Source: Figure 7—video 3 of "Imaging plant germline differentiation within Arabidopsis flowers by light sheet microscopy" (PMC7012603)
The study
The authors develop light sheet microscopy of living, detached Arabidopsis floral buds, with sepals removed and the bud embedded in agarose in a capillary, to follow germline cells inside the flower for hours to days.

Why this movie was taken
It is part of an example of using live imaging to study a mutant. The plant is smg7-1, a mutant in the nonsense-mediated RNA decay factor SMG7, whose meiosis had previously been studied in fixed tissue. Chromatin is labelled with HTA10:RFP (a tagged histone H2A), shown in grey. The reporter marks nuclei throughout the flower, so somatic nuclei are labelled as well as the pollen mother cells (male meiocytes) inside the anther loculus. Single panel, 10x detection objective. The printed clock runs from 0 to 250 min; the caption gives 2 min intervals, but the Figure 7 legend says 5 min, which better fits the clock and about 51 distinct frames. Scale bar 10 µm.

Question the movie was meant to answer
How do the chromosomes of smg7-1 pollen mother cells behave over time around the second meiotic division?

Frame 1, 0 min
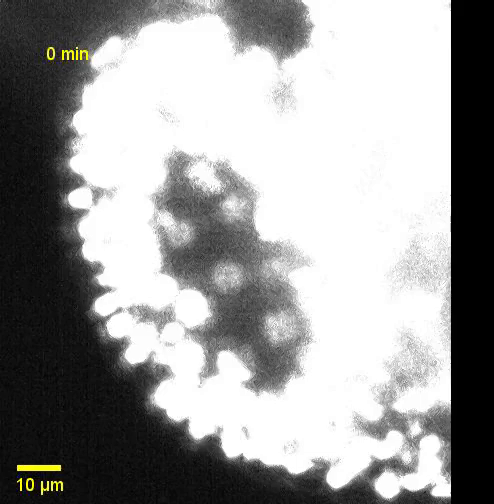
The pollen mother cells sit inside an anther loculus, enclosed by the tapetum that nourishes them and the outer wall layers. HTA10:RFP is incorporated into nucleosomes, so it reports where the chromatin is and how compact it is. Somatic wall nuclei are saturated at a display setting that reveals the far dimmer meiocytes.

Normally, meiosis I separates homologous chromosomes and, after a brief interkinesis, meiosis II separates sister chromatids. The four chromatin sets then decondense into nuclei, and cytokinesis produces a tetrad. Leaving meiosis requires cyclin-dependent kinase activity to fall and stay low. Fixed smg7 meiocytes are known to stall in an anaphase II-like state, implying faulty meiotic exit, but fixed cells cannot show whether their chromosomes are static or keep moving. The movie tests this.

At the start, the visible meiocytes have dispersed chromatin rather than metaphase plates. Several rounded, mottled nuclei, about 6–7 µm across, lie well apart in the dark loculus, the dark gaps being mostly unlabelled cytoplasm. Their similar look suggests near-synchrony. They could be in prophase I or interkinesis; one optical plane may miss a partner nucleus, so I cannot decide yet. The brighter, compact bodies at the loculus edge are probably tapetal nuclei.

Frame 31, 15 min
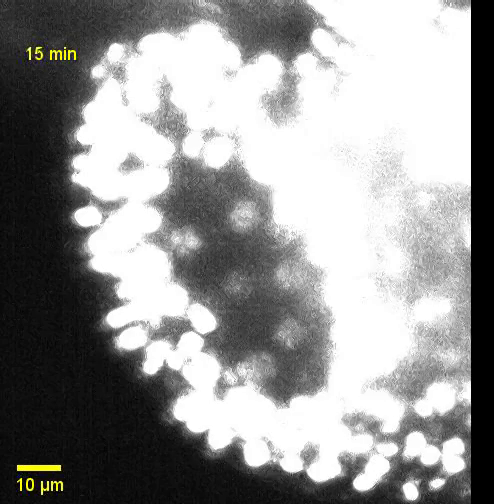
The pollen mother cells have not visibly entered a division: their chromatin is still dispersed in rounded, mottled nuclei, with no metaphase plate or separating chromosome sets. One nucleus beside the tapetum now looks lobed, with two or three brighter clumps. This could be early condensation, but a different slice through an uneven nucleus would look the same.

The apparent widening of the loculus and the fading of its central nucleus are probably not biological. Wall and tapetal nuclei change outline and neighbours along with them, so the optical plane has shifted through the anther, and a dimmer nucleus cannot be read as histone loss or decondensation.

Fifteen minutes without division fits either late prophase I or interkinesis, when CDK activity would be expected to be too low to hold chromosomes fully condensed. If these cells are in interkinesis, synchronous condensation into two plates per cell should follow; a single plate per cell would point to meiosis I.

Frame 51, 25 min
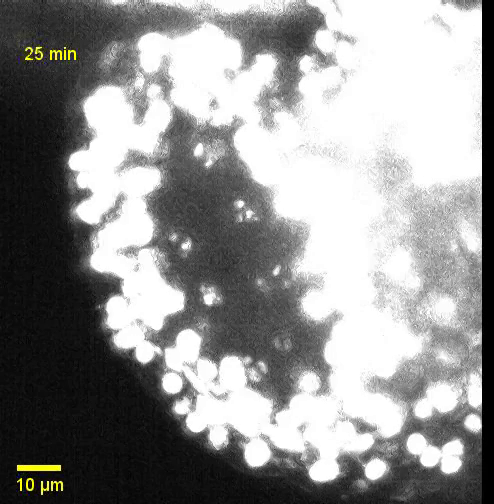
The pollen mother cells have entered a division phase together: within about five minutes their chromatin has collapsed from mottled nuclei into separate, compact bodies. At 20 min the nuclei were still rounded and diffuse; by 25 min most of the same sites hold two to four bright spots, each about 1–1.5 µm wide. The optical plane is still drifting, but a focus change alone would not turn so many nuclei into clusters. The lower nuclei look fainter and more ring-like, perhaps lagging or cut off-centre.

Rising CDK activity probably drives condensin to compact the chromosomes, concentrating HTA10:RFP. Nuclear envelope breakdown may follow or already have happened, but a chromatin marker cannot show it. In other plants, cytoplasmic channels between meiocytes are thought to help synchronise them; that may apply here.

Spots of this size suit individual chromosomes or bivalents, not yet aligned on a plate. Each former nucleus gives one cluster, and most clusters lie about 13–16 µm from the next, without the close pairs expected if each cell already held two interkinesis nuclei. That favours the end of prophase I, with paired homologues condensing as bivalents, although one optical plane could hide some partners.

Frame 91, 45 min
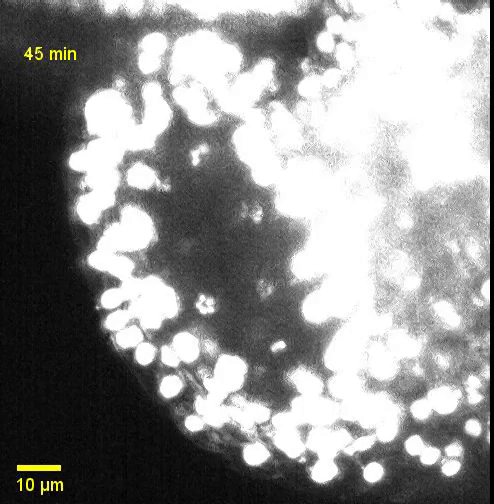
The pollen mother cells are gathering their condensed chromosomes onto spindle equators, though not all in step. Beside the tapetum, one cell's cluster pulls into a compact mass by 30 min and a bar about 4.5 µm long by 40 min. A cell deeper in the loculus follows, its faint ring becoming a short bright bar by 35–45 min. Spindle microtubules, unlabelled here, are probably capturing kinetochores and aligning the chromosomes. Other cells still show loose clumps, although drift in focus contributes to their fading.

By 45 min the first bar has become a ring of about five bodies. Arabidopsis has five chromosomes per haploid set, so this is most simply five bivalents at metaphase I, with the plate tilted face-on. Five chromosomes at metaphase II would give the same number, but then each cell should hold two plates.

I see one plate per site, well separated from its neighbours, and no second set, so the single plates strengthen the reading that these cells are in meiosis I and have not yet begun anaphase.

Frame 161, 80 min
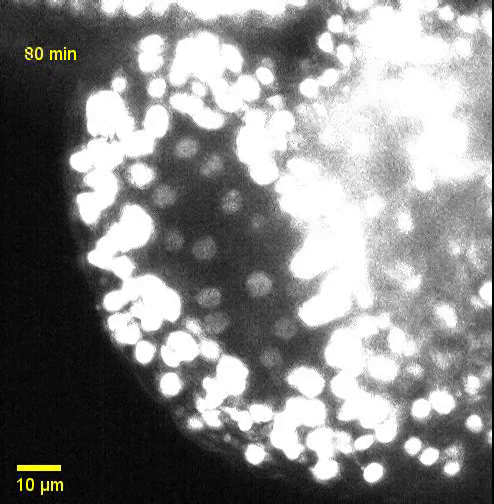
The pollen mother cells complete the first meiotic division almost in step and enter interkinesis. Compact plates or clusters persist to 50 min; by 55 min all seven or so cells in view have begun to separate their chromosomes, some as two arcs 3–5 µm apart and others as a face-on rosette of bodies. By 60 min several pairs of compact sets lie mostly about 7–9 µm apart. One plate giving two sets in each cell identifies this as anaphase I, with homologues leaving the five bivalents.

The anaphase-promoting complex presumably released separase to cut arm cohesin, while shugoshin protected the centromeric cohesin that holds sister chromatids together for meiosis II. A split this sharp across the loculus suggests that the cells share, or closely match, the timing of that release.

From 65 to 80 min the compact sets swell into about a dozen dimmer, rounded nuclei, about 5 µm wide, most with a neighbour 7–8 µm away, as expected when CDK activity drops and chromatin decondenses. Some nuclei lack visible partners, probably because these lie outside the plane. Exit from meiosis I looks intact here; meiosis II is the test.

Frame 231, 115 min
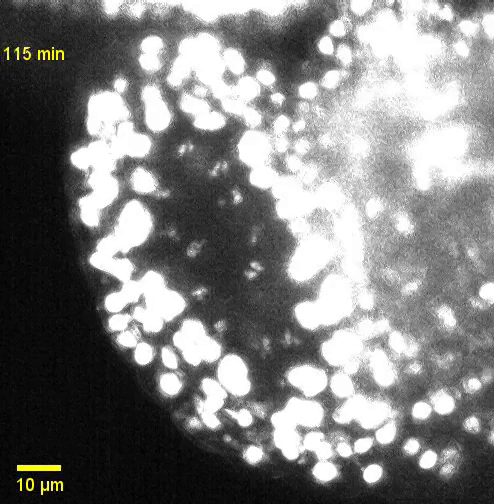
The pollen mother cells hold a quiet interkinesis and then condense their chromosomes again, most simply entering meiosis II together. From 80 to 105 min their chromatin stays dispersed in rounded nuclei, with only small changes in mottling and focus. By 110 min nearly every visible nucleus has shrunk into compact bright clumps, and by 115 min these have resolved into two to four bodies about 1–1.5 µm wide. Each cluster occupies roughly its former nucleus's site, so this is recondensation, not yet separation of sister chromatids.

Rising CDK activity probably reactivates condensin and permits spindle assembly. Partial retention of CDK activity after meiosis I is thought to block DNA replication while allowing this second entry. The roughly 35–40 min of decondensation matches interkinesis in wild type, about 38 min by spindle timing (PMC8509889), so this pause gives no sign of a defect. The switch within about 5 min across the loculus shows that meiocyte timing remains coordinated.

Because each cell made a single plate before this pause and two nuclei after it, the alternative that this is an extra round after meiosis II is unlikely.

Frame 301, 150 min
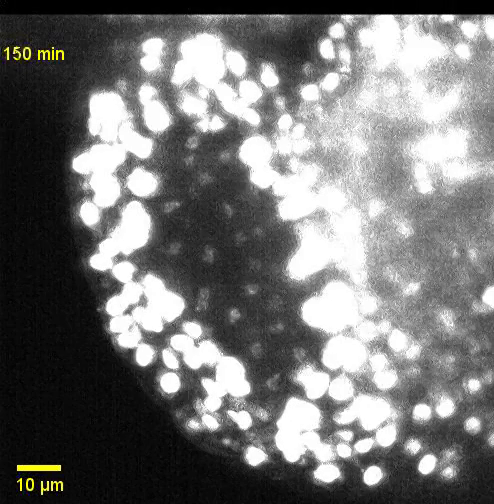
The pollen mother cells align their recondensed chromosomes and separate them in anaphase II, then start to decondense them. From 120 to 135 min several clusters tighten into short bars about 3–4 µm long, probably small metaphase II plates seen edge-on, while others stay open or are seen face-on. By 140 min clusters across the loculus have opened: one bar has become two parallel rows nearly 4 µm apart, which lie about 8 µm apart by 145 min, and another cluster has become a ring of separate bodies. By 145–150 min the same region holds about 18 bodies where it held about a dozen interkinesis nuclei, and they are dimmer and rounder, about 2–3 µm across.

Separase probably cleaved the remaining centromeric cohesin, freeing the sister chromatids, and falling CDK activity then let the chromatin relax. The rise from about seven clusters to twelve nuclei to about eighteen bodies fits two successive divisions, the last count being low because four products rarely lie in one plane. The companion wild-type recording passes through the same loose rows and dots before its tetrad nuclei round up, so smg7-1 cells appear able to segregate at meiosis II. Whether the new nuclei stay decondensed will test meiotic exit.

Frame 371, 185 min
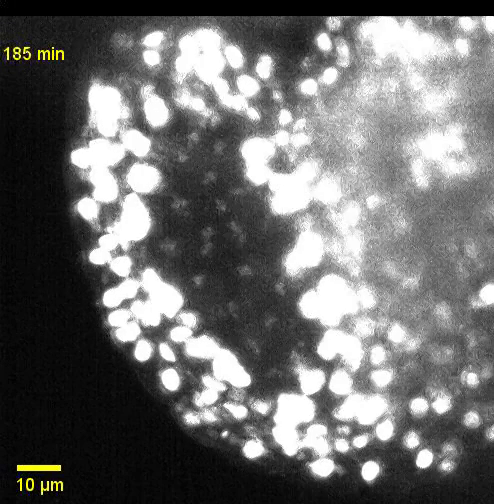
The pollen mother cells fail to hold their exit from meiosis: their chromatin relaxes briefly, then condenses a third time. From 155 to 170 min the products of the second division are dim, rounded nuclei about 3–4 µm across. By 175 min some show brighter clumps, and by 180 min many across the loculus have contracted into compact bodies, a few of them short bars. By 185 min several sites hold irregular groups of bodies about 1 µm wide. The wall nuclei hardly change over these minutes, so a focus shift does not easily explain the same smooth-to-clumped switch at many sites.

In the companion wild-type recording the four products stay round and smooth for at least 40 min, until it ends, whereas here relaxation lasted only about 20 min. This fits the faulty exit suspected in smg7-1: CDK activity probably falls enough for decondensation, then rises again. Pollen mother cells of the weaker allele smg7-6 likewise fully condense their chromosomes and build four separate spindles, each with about five chromatids, after meiosis II (PMC8509889). Such chromatids have no sister left to pair against, so stable alignment would not be expected. This round is an extra one.

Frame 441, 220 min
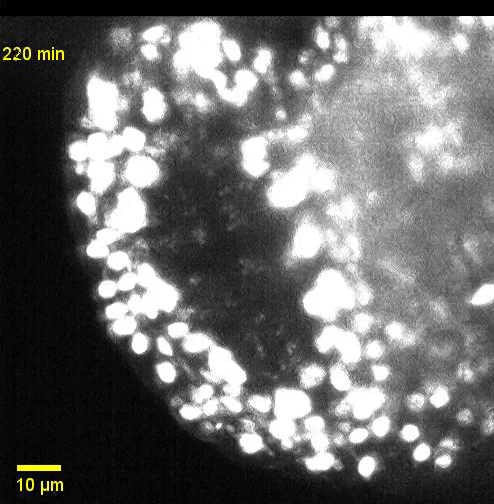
The pollen mother cells lose the grouping of their chromosomes during the third condensed state. The compact groups of about 185 min come apart, and from 190 to 205 min the chromatin lies as more numerous, smaller specks about 1 µm across, spread loosely through the loculus. Some specks briefly line up in short rows, but no two clear sets move apart as they did at 55–60 and 140–145 min.

Single chromatids would explain this: without a sister, kinetochores cannot be held stably from opposite poles, so a spindle would tend to shuffle and scatter them. Spindles are unlabelled here, but smg7-6 pollen mother cells do rebuild them after meiosis II, through up to four extra cycles, and distribute chromatin unequally (PMC8509889). Scattered specks like these could give an anaphase II-like picture in fixed cells, though they arise after a second separation has already taken place.

By 210–220 min the specks are fainter, but they remain specks, without smooth round nuclei; a slow loss of signal explains part of the fading. A few have drawn together, including a ring of bodies about 5 µm wide in the middle of the loculus. Stable exit is still not visible.

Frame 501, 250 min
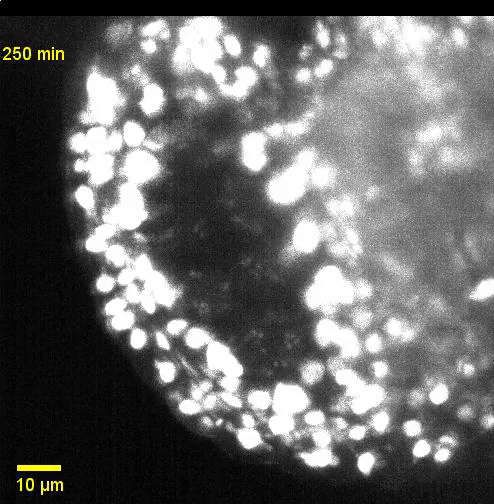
The pollen mother cells end the movie without forming lasting tetrad nuclei, and their scattered chromatin is still mostly in condensed pieces. From 220 to 235 min some specks regather: in mid-loculus a ring of bodies tightens by 225 min into a short bar about 4 µm long, then loosens into arcs by 235 min. This could be a further attempt to align chromatids on a spindle, but it is one faint cluster in one plane, and no separated sets follow. From about 235 min other groups, mainly in the lower loculus, form rings 2–3 µm across, some present at 250 min. They look like circles of separate specks as much as relaxed nuclei, so I cannot tell loose chromatid clusters from chromatin opening inside micronuclei.

The chromatin does not regain the smooth texture of 160–170 min, and the overall signal has faded slowly, so dimness alone is no evidence of decondensation. In a companion recording of the same mutant, scattered specks do give way to small, smooth nuclei, so relaxation may come later here.

Across the movie the chromosomes are not frozen in an anaphase II-like arrest. They divide twice, relax, condense again and scatter, implying that smg7-1 cells start to exit but cannot make it final, probably because CDK activity does not stay low.

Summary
Pollen mother cells segregate chromosomes twice and must then lower CDK activity for good to form tetrad nuclei. HTA10:RFP reports chromatin compaction and position in these cells. They begin with dispersed chromatin (0–20 min) and condense nearly together by 25 min. Single plates form by 40–50 min, and about seven visible cells enter anaphase I in the same step, at 55 min. Chromatin relaxes in about a dozen rounded nuclei until 105 min, an interkinesis of normal length, then recondenses by 110 min. Short bars form at 120–135 min, and clusters across the loculus open at 140 min in anaphase II, giving smaller, dimmer nuclei by 155–170 min. Those nuclei do not last: by 180 min many have condensed a third time, and by 190–205 min the groups have come apart into scattered specks. Some specks regather after 220 min, but no smooth nuclei return by 250 min. CDK activity, which was not measured, probably falls enough to start exit and then rises again. Cell walls were not labelled, so cytokinesis is unknown.

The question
The movie largely answers. Around the second division smg7-1 chromosomes condense (110 min), align in at least some cells (120–135 min), separate (140–145 min), relax (155–170 min), recondense (175–185 min) and scatter (190–205 min). Two successive divisions, with visible clusters or nuclei rising from about seven to twelve to eighteen, identify the second as meiosis II; four products were not counted in each cell. In the companion wild-type recording, nuclei stay smooth for at least 40 min after meiosis II, until it ends, so the third condensation is abnormal. This argues for failed exit rather than a frozen anaphase II. Spindle imaging in the weaker allele smg7-6 agrees, showing up to four extra cycles of spindle assembly after meiosis II (PMC8509889). The first two condensations and both separations are the clearest evidence. The third condensation is well supported but fainter. Regathering after 220 min is weak, and a second decondensation was not shown.

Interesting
1. Condensation appears across the loculus within about 5 min at 25 and 110 min and within about 10 min at 175–185 min, and both anaphases are near-synchronous. Coordination may outlast normal meiosis, through shared cytoplasm or equal intrinsic timers. I am confident for the first two rounds, less for the third. Test: track cells in 3D and block or ablate connections.

2. The first two divisions run on nearly wild-type timing, and the defect shows only afterwards: the relaxed phase after meiosis II lasts about 20 min here, against 35–40 min in interkinesis. By spindle timing in smg7-6, that second pause averages 32 min and later ones are substantially longer (PMC8509889), so the pauses do not simply shorten each round. Residual CDK activity could set when each round restarts. Confidence is moderate. Test: image a CDK activity reporter with HTA10:RFP, and reduce the dose of the meiotic cyclin TAM.

3. The extra round breaks compact groups into scattered specks, and one cluster later tightens into a bar and loosens again. Single chromatids may fail to biorient, so spindles would shuffle them into uneven groups; smg7-6 cells end as polyads with unequal chromatin and few viable pollen (PMC8509889). Confidence is moderate for scattering, low for its cause. Test: label spindles, centromeres and nuclear envelope, and follow cells to pollen.

